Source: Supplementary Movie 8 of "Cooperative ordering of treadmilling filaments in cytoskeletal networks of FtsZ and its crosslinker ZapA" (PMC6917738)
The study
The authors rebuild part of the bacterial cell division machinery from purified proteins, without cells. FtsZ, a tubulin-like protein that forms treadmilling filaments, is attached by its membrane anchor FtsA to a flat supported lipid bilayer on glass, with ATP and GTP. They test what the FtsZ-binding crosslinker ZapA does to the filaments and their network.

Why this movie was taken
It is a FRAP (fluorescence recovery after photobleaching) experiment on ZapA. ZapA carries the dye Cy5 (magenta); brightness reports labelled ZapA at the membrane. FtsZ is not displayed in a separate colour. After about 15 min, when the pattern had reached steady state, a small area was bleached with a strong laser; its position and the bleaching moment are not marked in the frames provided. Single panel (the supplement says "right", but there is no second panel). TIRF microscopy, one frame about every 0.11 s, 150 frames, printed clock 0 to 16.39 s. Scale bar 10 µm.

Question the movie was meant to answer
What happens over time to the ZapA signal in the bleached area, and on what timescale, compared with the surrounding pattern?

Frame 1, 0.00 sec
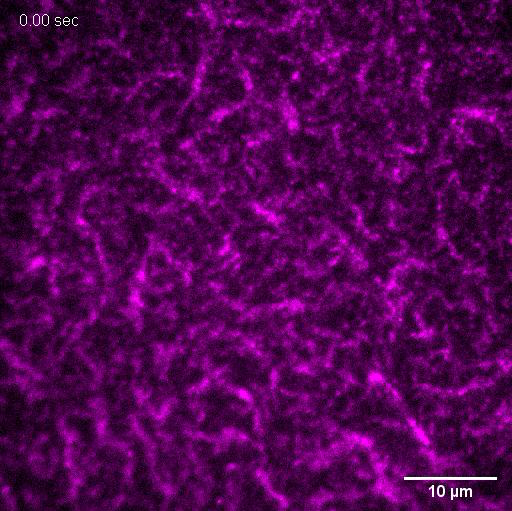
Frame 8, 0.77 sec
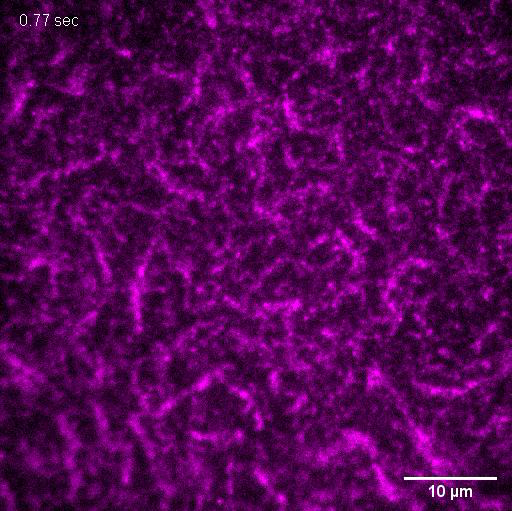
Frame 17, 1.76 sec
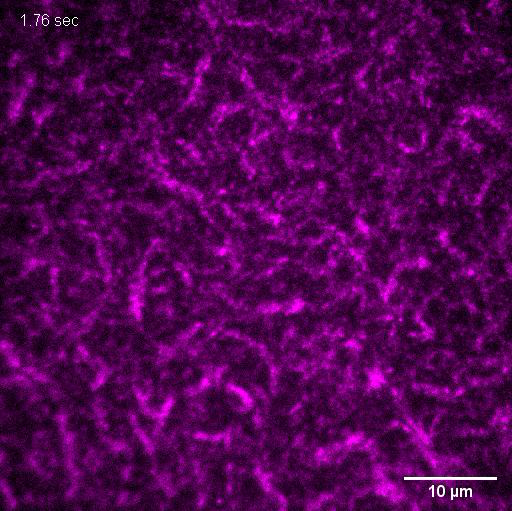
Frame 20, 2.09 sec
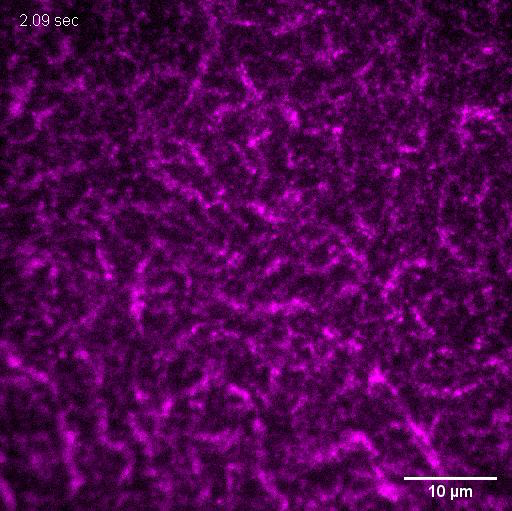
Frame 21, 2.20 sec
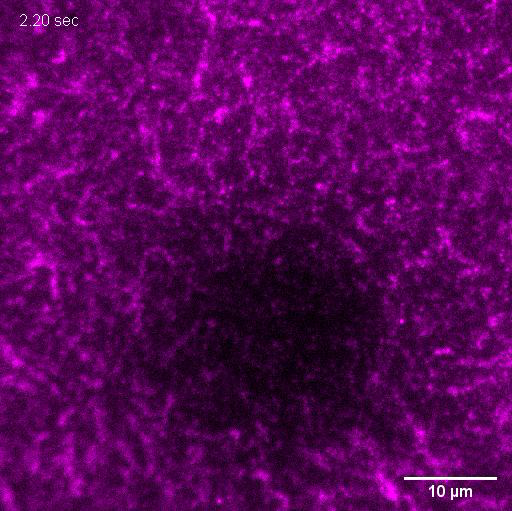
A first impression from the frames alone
ZapA flicker seems faster than the FRAP time would predict for a single residence time. Frames show streams several micrometres long gaining or losing much of their contrast within one to a few frames (0.1-0.3 s), while the patch refills with a time constant of about 1.6 s (notes). For one-step exchange at a fixed number of sites, bound-ZapA fluctuations should decay over about the same time as FRAP, so bound signal in neighbouring frames should be strongly alike. Inference: either most of the flicker is photon noise or unbound ZapA crossing the TIRF layer, or single docking events are much shorter than 1.6 s and repeated rebinding slows the recovery. A third option is coherent loading or unloading along a bundle through cooperative docking. Photon noise alone should not be correlated over micrometres, but the eye easily joins random specks into streams, so the coherence is itself unproven.

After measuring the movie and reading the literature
ZapA flickers locally faster than bleached areas refill
In this one movie, the labelled ZapA signal on FtsZ bundles flickers in spots about as small as the microscope can resolve, losing most of its memory in about a quarter of a second, although a wide bleached area takes about 1.7 s to refill; whole bundles do not blink together to any large extent, and whether the flicker is ZapA leaving or the dye blinking is untested.

What could not be tested comes first. No laser-power series, spot-size series or raw data are available, so the movie cannot tell ZapA unbinding from Cy5 blinking, and the one transport model that could be tested was not favoured.

ZapA crosslinks treadmilling FtsZ filaments, and the source paper argues that it does so through brief contacts. The first reader noticed streams flickering within 0.1-0.3 s, too fast for a protein whose bleached patch needs over a second to refill.

The speed is real in this movie. Frame-independent noise is about a third of the fast variance; the rest mostly loses its memory in about 0.25 s, before the bleach and in all quadrants. All 49 of 49 streams measured are faster than 0.85 s and none reaches 1.7 s, while the patch refills with a time constant of 1.7 s. FtsZ filmed at the same interval lacks the fast part. Slower ZapA movies agree coarsely but cannot time it.

Streams do not blink as units to any large extent. Fluctuations are about 0.4 um wide, and the two ends of 49 streams change almost independently, r 0.03 +- 0.02, where an injected 10% common flicker gives 0.20. A weak remainder is possible: 5 of 49 streams do correlate end to end, where about one is expected, and stream totals vary somewhat more than independent spots predict.

Why is FRAP slower? A plain mixture of brief and long-lived molecules should show a fast FRAP step, and none appears (-0.02 +- 0.06). Sub-second contacts with repeated rebinding or limited supply would explain both. But sideways diffusion from bleached solution fits no better than uniform recovery (rms 0.0311 against 0.0289), and rebinding itself was not tested. Dye blinking would also be local and invisible to FRAP; the same dye on FtsZ behaves more steadily, though possibly at other settings.

The paper already plots a FRAP half-time of 3.01 s beside a single-molecule lifetime of 0.95 s, without discussing the gap in the passages read. A 2025 HS-AFM study measured 0.34-0.66 s for isolated ZapA and 3.8 s beside neighbours. Brief ZapA docking is therefore known. What is added is a modest within-movie comparison and a bound on bundle-wide coherence. Movie 8's half-time, 1.2 s, lies below every point in Fig. 7d; the printed clock of Movie 4 gives about the published FtsZ value, so this discrepancy remains unexplained.

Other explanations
1. Cy5 blinking, about 25%, not excluded. For: it would be local and invisible in FRAP, which is exactly the pattern seen. Against: tau differs on and off streams (0.23-0.26 against 0.12-0.14 s); FtsZ-Cy5 spots lose 29-40% per first 0.5 s against 65% for ZapA-Cy5. Those FtsZ losses are faster than later ones in the same movie, which may itself be blinking or missed detection, and labels and laser settings may differ.
2. Mixture of brief and neighbour-stabilised ZapA, about 15%. For: Movie 9 survival is multi-exponential (0.9 rising to 3.6 s; 5% chance matching inflates the tail); a slower part exists in the flicker; HS-AFM 3.8 s with neighbours. Against: no fast FRAP step, unless the fast species are brighter clusters.
3. Photon noise or free ZapA crossing the TIRF layer, about 3% as full explanation. It is about a third of the fast variance (210 of 635) but does not correlate across frames.
4. Coherent bundle loading, about 5% as main cause. Large common flicker (10% or more) is excluded on average. Not excluded: a few per cent, or a minority of streams. For it: 5 of 49 streams with significant end-to-end correlation; stream SD above the tile-independent null in 2 of 3 streams (9.8 against 6.1; 7.5 against 4.9); stream/spot ratio 0.42 against 0.33-0.35 in an independent simulation.
5. Focus, vibration, codec or display scaling, about 3%: absent in FtsZ Movie 4, unchanged without normalisation.

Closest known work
Nearest: PMC12216130 (2025, opened), HS-AFM of Klebsiella ZapA on FtsZ: repeated binding and dissociation, residence 0.34 s (single protofilament), 0.66 s (double), 3.8 s with neighbours. Same: sub-second ZapA events. Differs: mica, no FtsA membrane, no FRAP.
PMC6917738 (source, opened): both FRAP and single-molecule times in this assay.
PMC9098913 (opened by keyword): related assay for FtsA; no ZapA kinetics found in passages read.
PMC12754632 (opened by keyword): cites transient ZapA binding, no kinetics found.
PMC9105003 (FRAP transport and kinetics review): title and opening only. That transport or rebinding slows FRAP is established knowledge.
Left as new: only the within-movie comparison (0.25 s local flicker against 1.7 s refill) and the bound on bundle-wide coherence.

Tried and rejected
Drift, duplicated frames, normalisation, regional illumination, finite-window bias: none produces the 0.25 s part. FtsZ Movie 4 as negative control: no fast part. Large stream-wide blinking, with injected positive controls: not seen on average. Simple two-population exchange: no fast FRAP step. Sideways-diffusion-limited FRAP: not favoured over uniform recovery; Gaussian patch spreading unstable. Exponential fit to Movie 4 failed and was replaced by the 50% crossing; its curve is sigmoid, perhaps from display scaling, so such scaling may also distort Movie 8. Box-averaged covariance falls above 1.6 um because of filtering, so coherence rests on the two-end test.

